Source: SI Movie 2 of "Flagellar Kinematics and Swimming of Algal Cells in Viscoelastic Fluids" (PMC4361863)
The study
The authors film wild-type Chlamydomonas reinhardtii, a green alga with an ellipsoidal body roughly 10 µm in size and two anterior flagella each about 10 µm long, swimming in Newtonian fluids (buffer with Ficoll) or viscoelastic fluids (dilute polyacrylamide solutions). They track the cell body and flagella to ask how fluid viscosity and elasticity affect beating and swimming.

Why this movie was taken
It is one of three supplementary movies illustrating the swimming gaits seen in the recordings, used when sorting cells for analysis. Single panel, transmitted-light view, no fluorescent marker. Cells swim in a free liquid film about 20 µm thick and are imaged at 20× or 60× with a high-speed camera; the methods state 600 frames per second and dark field, but the rate and optics of this file are not confirmed. The fluid used here is not stated. No clock or scale bar is visible in the frames supplied.

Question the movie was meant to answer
How does this cell swim, that is, how do its body position and orientation change over time, and how do its two flagella move relative to each other where visible?

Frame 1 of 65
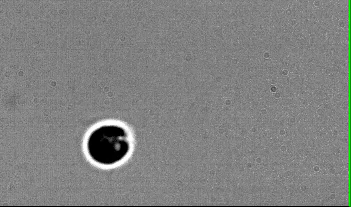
A single Chlamydomonas cell hangs in a thin liquid film, free to move and turn. Two flagella normally grow from its anterior pole, each a membrane-covered 9+2 axoneme in which ATP-driven dyneins slide microtubule doublets to make bends. In the familiar breaststroke, both flagella sweep back together in a power stroke, then fold forward close to the body in recovery. At this scale viscosity overwhelms inertia, so the cell moves forward during the power stroke, slips back during recovery, and stops almost at once if beating stops. Unequal or out-of-phase beating would turn it. The experiment asks how fluid viscosity and elasticity alter this cycle; which fluid surrounds this cell is not stated.

The cell body is intact and nearly round in projection, so its long axis is either only slightly longer than the others or partly tilted toward the viewer. Its dense contents, largely a cup-shaped chloroplast, make it strongly contrasting, while a paler notch and spot near one edge probably mark a less dense region, perhaps the anterior cytoplasm or vacuoles. Both flagella are present but barely resolved: one lies back along its flank, and the tip of the other trails past the opposite flank, as at the end of a power stroke. One frame cannot show whether the cell is swimming, or which way.

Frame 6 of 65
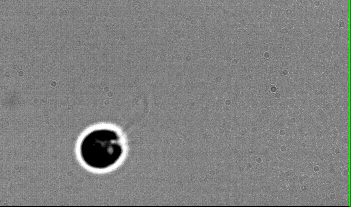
The cell is in a recovery stroke, and it slips backward as its flagella are carried forward. One flagellum first lies bent against the anterior flank, then bulges out as a rounded loop and unfolds ahead of the body, ending extended from the notched side with its outer part still hooked. Dynein-driven bends are probably travelling outward along the axoneme, straightening the base behind them.

The body shifts roughly a sixth to a fifth of its diameter away from the flagellum. It barely moves at first and goes fastest as the loop opens forward, then slows. Folding close to the body normally reduces drag, but pushing the flagellum forward still drives the cell back. The flagellum's emergence supports the notch marking the anterior pole.

The second flagellum is much fainter, but it also bends: a small bulge swells on the other side of the notch while the first loop is forming, and only a short stub remains there later. Both flagella therefore recover nearly together, with the first more fully traced. The notch and inner spot keep their bearing within a few degrees, as expected if the two sides' turning effects nearly cancel.

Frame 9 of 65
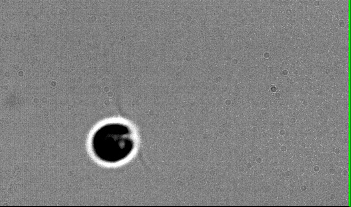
The cell has switched from recovery to its power stroke, so it now swims forward, notched end leading. The extended flagellum loses its outer hook and swings outward until it stands roughly broadside to the swimming direction. The second flagellum first shows as a short stub on the other side of the notch, then as a longer line that sweeps rearward over the opposite flank. The two lie at near mirror-image angles about the swimming direction at each step where both can be seen, so they are making a nearly synchronous breaststroke.

The body advances about a quarter to a third of its diameter, slowly at first and fastest at the end, as the flagella turn broadside to the direction of travel. A slender rod meets nearly twice the drag moving sideways as lengthwise, so this posture pushes most fluid backward. The gain already exceeds the preceding slip by about half.

The notch and inner spot keep their bearing, so the flagella's turning effects probably nearly cancel. Forward motion toward the notch further supports it as anterior.

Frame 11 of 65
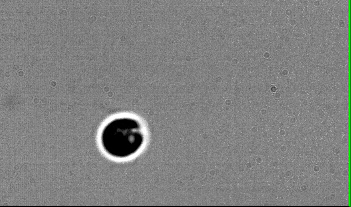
The cell is driving through the later power stroke, and forward swimming continues with only a slight easing. Its body advances about another fifth to a quarter of a diameter in less time than the previous gain, the second step about a fifth smaller than the first, so thrust is still outweighing drag. With inertia negligible, this motion must come from flagella still pushing fluid rearward, not from coasting.

The flagellum on one flank lies back ever closer to the body, ending as a trace hugging that side. Its partner swings rearward as well and ends as a short, faint trace low on the opposite flank, at a similar trailing angle. Both completing the sweep together supports a breaststroke. Dynein-driven bending near the flagellar bases probably powers it.

The notch still leads and keeps its bearing, so the two sides' turning effects remain nearly balanced. Forward travel now clearly exceeds the earlier slip, giving a net advance; no renewed backward slip has begun.

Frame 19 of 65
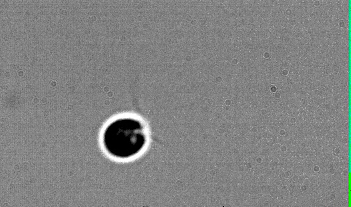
The cell finishes one breaststroke, recovers, and starts the next power stroke, so its motion goes forward, back, then forward again. The body first gains slightly, then slips about an eighth of its diameter away from the notched pole. During the slip, the better-seen flagellum bulges from the anterior flank as a rounded loop that opens ahead of the body. This repeats the earlier recovery shape, supporting a regular dynein-driven bend that travels outward. The partner makes a smaller, fainter bulge on the other side of the notch at almost the same time, so both recover nearly in step.

The slip stalls as the better-seen flagellum straightens, and the body moves forward again as both swing outward at roughly mirror-image angles, the better-seen one perhaps slightly ahead.

Slip-to-thrust reversals are about 11 frames apart, or roughly 55 Hz if recorded and shown at 600 frames per second without skipped frames, which is unconfirmed. The notch rocks by less than about 10° and returns, so there is little net turning.

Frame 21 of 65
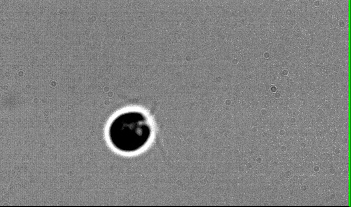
The cell is in its second power stroke, but its two flagella begin to part company. Both sweep rearward from slightly forward-leaning positions, and the better-seen one leads. By the end it lies back over its flank and its base has already curved out beside the notch, so it is starting recovery. Its partner is then only about broadside to the body axis and still pushing. The strokes started almost together, so this looks like a breaststroke in which one flagellum has cut its sweep short.

The body advances about a fifth of its diameter with the notch leading, and its second step is smaller than its first. The path bends somewhat toward the better-seen flagellum's flank, and in the last step the notch and spot swing nearly 10° the same way. Both fit a partner that goes on pushing while the other flagellum's thrust falls. No backward slip has begun, which also suggests that the partner still supplies net thrust.

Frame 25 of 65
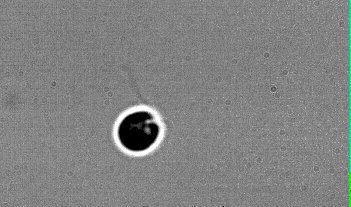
The cell's flagella are now out of step, and the body turns as a result. The better-seen flagellum, whose early bend came before its partner had finished pushing, folds into a loop beside the notched pole, opens outward with its outer part hooked, and then starts another sweep toward its own flank. Its partner meanwhile trails rearward on the opposite flank, finishing its power stroke, and then probably begins recovery as a small bulge beside the notch, just as the better-seen flagellum is pushing again.

The notch and spot swing a further 10–15° toward the better-seen flagellum's flank, then start to swing back. That fits first the partner pushing alone, then the better-seen flagellum pushing while the partner recovers. There is no backward slip; the body keeps moving by nearly a fifth of its diameter, obliquely forward and away from the better-seen flagellum.

The hooked, extended posture returns after about seven frames instead of 11, while the partner's recovery comes about 11 frames after its last one. One flagellum has therefore beaten faster than the other. Other recordings describe such a "slip", in which the trans flagellum briefly beats faster with a smaller sweep while the cis keeps its rhythm (PMC3973360).

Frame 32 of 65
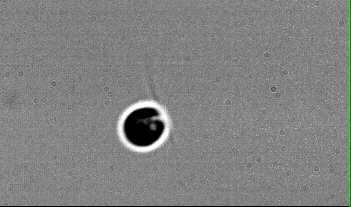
The cell undoes the turn, then returns to an ordinary breaststroke as the flagella fall back into step. The better-seen flagellum first leans back along its flank, yet the body barely advances and instead the notch and spot swing back about 15°. This fits a stroke whose forward push is offset by its partner: the partner's bent base can be seen ahead of the notch, carried forward in recovery.

The better-seen flagellum then loops forward and the cell slips back about a tenth of its diameter. The partner extends first and starts its power stroke while the other is still hooked ahead of the pole, so it now leads. The body then moves forward by about a quarter of its diameter, faster in the last step, as both swing rearward. The notch also swings about 10° toward the better-seen flank during this change, as expected if the partner pushes first.

The better-seen flagellum again returns to a similar posture in about seven frames, while the partner's power strokes stay about 11 frames apart. Missing frames would shorten both, so its beat really was faster. It has gained one whole beat on its partner, which is how the slip ends.

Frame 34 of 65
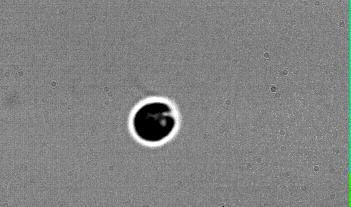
The cell is in the middle to late part of its power stroke, and this is its main burst of forward travel. The better-seen flagellum swings from roughly broadside to clearly trailing, ending low over its flank, while the body advances about a quarter of its diameter with the notched pole leading. The first step is somewhat larger than the second. Thrust probably eases because a flagellum leaning back pushes less fluid directly rearward, although dynein-driven sweeping evidently continues, since the cell would otherwise stop almost at once.

The partner runs ahead: it is already leaning back at the start, shrinks to a short trace low on the opposite flank, and is then lost from view. The two are therefore offset by a small part of a beat, but both push rearward at once for much of the stroke. The body travels nearly straight along the notch direction, without the earlier oblique drift, and the notch and spot swing back only a few degrees. No recovery loop or backward slip has appeared yet.

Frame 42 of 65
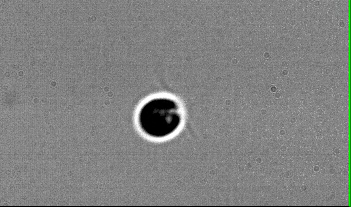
The cell completes another recovery and begins a new power stroke, again moving back and then forward. The better-seen flagellum first folds against its flank as forward travel nearly stops. It then bulges beside the notched pole as a rounded loop, opens ahead of the body and straightens with its tip hooked, which fits a dynein-driven bend moving outward. The partner's smaller bulge appears on the other side of the notch at nearly the same time, perhaps slightly earlier, so the flagella recover almost in step. The body slips back about a seventh of its diameter, mostly while the loop opens, and slows as the flagellum reaches full extension.

Thrust then takes over. Both flagella swing outward on opposite sides at near mirror-image angles, and the body advances about a quarter of its diameter, fastest in the last step. This supports a nearly synchronous breaststroke again.

A similar posture returns after about ten frames, closer to the first 11-frame spacing than to seven. The notch keeps its bearing within several degrees, so the cell holds its heading and gains ground overall.

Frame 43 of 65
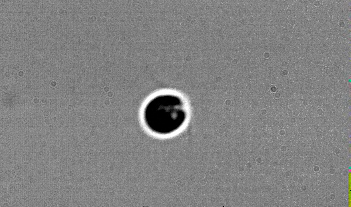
The cell is in the middle of its power stroke, and both flagella push fluid rearward as the body swims on with the notched anterior pole leading. In this single step the body advances roughly a seventh of its diameter, similar to the fast steps of the earlier power strokes. With inertia negligible, so quick an advance means that thrust is still being made.

One flagellum swings from roughly broadside to the swimming direction to a trailing angle beside its flank. The other is reduced to a faint trace near the opposite flank, which suggests that it has also leaned back, though its full shape is lost. This fits continued dynein-driven sweeping on both sides, but does not show whether the two are exactly in step.

The notch and inner spot keep their bearing and the path stays close to the notch direction, so the sideways and turning effects probably nearly cancel. No recovery loop or backward slip has begun.

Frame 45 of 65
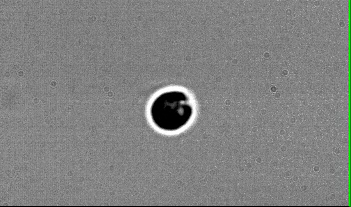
The cell is finishing its power stroke, and its forward swimming is slowing as thrust runs out. The body advances about a sixth of its diameter with the notched anterior pole leading, but the second step is only about half the first. Because the body cannot coast at this scale, its slowing should closely follow the falling push from the flagella.

The better-seen flagellum trails far back over its flank and ends curved close to the body. There it is shielded by the nearby cell surface and lies mostly along the swimming direction, so further bending probably drives little fluid rearward. Its dyneins may already be switching toward the recovery bend, but no loop is visible yet beside the notch.

The partner is reduced to a faint, short tip low on the opposite flank, so it too is trailing and both strokes appear to end at about the same time. The path stays close to the notch direction, and the inner spot turns by less than about 10°, so any imbalance between the two sides is small. Backward slip has not started.

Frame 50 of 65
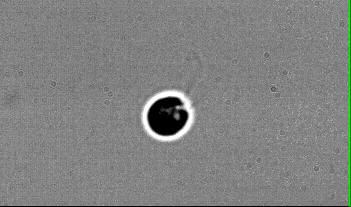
The cell is in its recovery stroke, and it slips backward as the flagella swing forward again. The better-seen flagellum first hugs its flank with a bend near the notched anterior pole. The bend then swells into a rounded loop, opens ahead of the body and ends extended with its outer part hooked back. This confirms the switch to recovery suspected earlier, and fits a dynein-driven bend travelling outward while the base straightens.

The body scarcely moves while the flagellum lies folded, then slips about a seventh of its diameter, mostly as the loop unfolds away from the surface. That returns only about a quarter of the distance gained in the preceding power stroke. This difference in drag between the two strokes gives the cell net travel without inertia.

The partner shows a faint bulge on the other side of the notch while the better-seen loop is forming, then a short forward stub. It is therefore recovering at about the same time. The notch and inner spot turn by only a few degrees, so the cell slips without clearly turning. No new power stroke has begun.

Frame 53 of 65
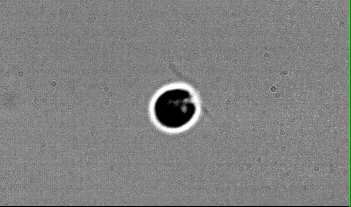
The cell begins another power stroke, and recovery gives way to forward swimming with the notched anterior pole leading. The better-seen flagellum loses its outer hook, extends nearly straight and swings toward its flank, ending roughly broadside to the direction of travel. Its partner emerges as a faint trace on the opposite side and sweeps rearward to a less advanced angle.

The two push together in a breaststroke, but the better-seen flagellum leads by perhaps 10–15°. That resembles the stroke just before the earlier slip, so the flagella may be starting to drift apart again.

The body advances about a quarter of its diameter. It barely moves at first and goes fastest at the end, as the flagella turn broadside and dynein-driven sweeping probably pushes most fluid backward. The path tilts somewhat toward the better-seen flagellum's flank, also as before the earlier slip. The broadside posture returns after about eleven frames, so the rhythm between slips is close to the original one. The notch and inner spot rock by only about 5°, so the two flagella's turning effects nearly cancel.

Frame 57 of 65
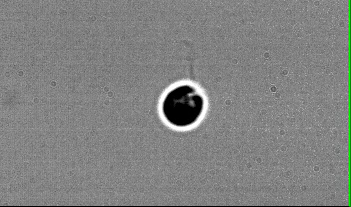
The cell's two flagella fall out of step again, and again the cell turns. The better-seen flagellum cuts its sweep short and already has a new bend beside the notch while its partner is still sweeping rearward on the opposite flank. It then swells into a loop, opens and ends extended with a hooked tip, only about seven frames after its last extended posture.

The body advances, nearly stalls, then drifts obliquely forward and away from this flagellum by roughly an eighth of its diameter, without the usual backward slip. The notch and inner spot swing about 20° toward its flank within about three frames, as expected while the partner pushes alone and trails to the end of its stroke. The partner then fades against the flank.

In other recordings of Chlamydomonas, one flagellum (the trans) can "slip" by beating faster with a smaller sweep while the cis keeps its rhythm (PMC3973360). This event and the similar earlier one, which also turned the cell by about 20°, fit that well. The partner's power stroke still comes about 11 frames after its last, so missing frames do not explain the short interval.

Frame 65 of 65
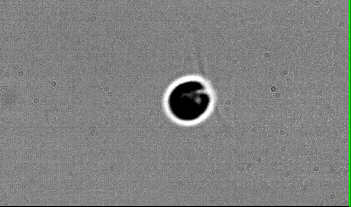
The cell finishes its out-of-step beat, reverses the turn that came with it, and resumes swimming. The better-seen flagellum sweeps from extended to lying along its flank, yet the body barely advances. Instead, the notch and spot swing about 20–25° away from it, as expected if this flagellum pushes while its partner gives no thrust. The partner can be seen recovering meanwhile: it bulges beside the notch, and its bent base is then carried ahead of the pole.

The better-seen flagellum then loops forward, and the body moves about a tenth of its diameter, obliquely backward and toward that flank. The partner extends first and starts its power stroke while the other is still hooked, so it leads. The body advances about a fifth of its diameter, fastest at the end, and roughly half the turn reverses.

The better-seen flagellum's extended posture again returns after about seven frames, while the partner keeps its 11-frame spacing. That repeats the earlier slip: two quick beats with a short sweep, then the flagella nearly in step with the partner slightly ahead. Overall, the cell swims by breaststroke, with brief slips that swing it one way and back.

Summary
This *Chlamydomonas* cell swims by pulling fluid past its body with two anterior flagella. Dynein-driven bending makes a broad rearward power stroke, then folds each flagellum forward in recovery. Where inertia is negligible, the cell advances only because power strokes gain more than recovery loses. Times are frame numbers, because the frame rate is unconfirmed.

The cell slipped backward as its flagella unfolded (frames 1–6), then swam forward as both swept back (7–12). Similar cycles followed, with clear forward bursts around frames 18–21, 31–35, 41–45, 52–54 and 64–65, and slips around 13–17, 27–29, 36–39, 47–50 and 61–62. A full power stroke moved the body about half a diameter or a little more; one following slip cost about a quarter of that. Twice the flagella fell out of step (near 21–30 and 54–63). Each time the better-seen flagellum made two short, quick beats, and the body swung about 20° and back. By frame 65 it had travelled about two body diameters, notch leading, within about 15° of its original heading.

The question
Body motion is clear: the cell moves forward and back, with a net advance toward its notched pole (compare frames 1, 19, 34, 45 and 65). Orientation rocks by less than about 10° in ordinary beats. It swings about 20–25° toward the better-seen flagellum's flank in frames 20–23 and back by 27, then repeats this in frames 53–56 and 56–60, followed each time by a smaller swing of about 10–15°.

The flagella mostly make a nearly synchronous breaststroke: both sweep back at near mirror-image angles (frames 8–10, 42–43) and fold forward together (2–3, 14–15, 35–36, 46–48). The partner is faint, but its power and recovery strokes recur about every 11 frames throughout. The better-seen flagellum keeps 10–11 frames in ordinary beats and drops to six or seven during each mismatch. So the gait is a breaststroke interrupted by slips. A regularly beating cell in another movie of this study keeps both flagella in step, rocking only about 5° within a beat. The fluid's effect cannot be judged here.

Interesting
1. One flagellum makes an extra beat in each mismatch. Because its partner keeps its rhythm, missing frames cannot explain the short intervals. Its sweep is also cut short, as in the "slips" described elsewhere, in which the trans flagellum speeds up by about 30% (PMC3973360); here the interval shortens more. The better-seen flagellum is therefore probably the trans. High confidence in the extra beats, low to moderate in the identity. Test: identify the eyespot, which marks the cis side.

2. Both mismatches swing the cell the same way and then almost undo it. The partner first pushes alone, then the quick flagellum does. A single slip may therefore wobble the cell more than steer it, and cost speed: net advance per frame was about a quarter lower in the two slip cycles than in the early and late ordinary ones. Moderate confidence from two events. Test: relate slips to turning and speed across many cells and fluids.

3. The notch and spot stay similarly placed, so the cell shows little roll about its long axis. Free-swimming *Chlamydomonas* rolls at 1–2 Hz (PMC7617974), which would give roughly 40–80° here if the rate is 600 frames per second; the thin film may suppress this, or the rate may differ. Low confidence. Test: vary film thickness and track an identified eyespot for longer.

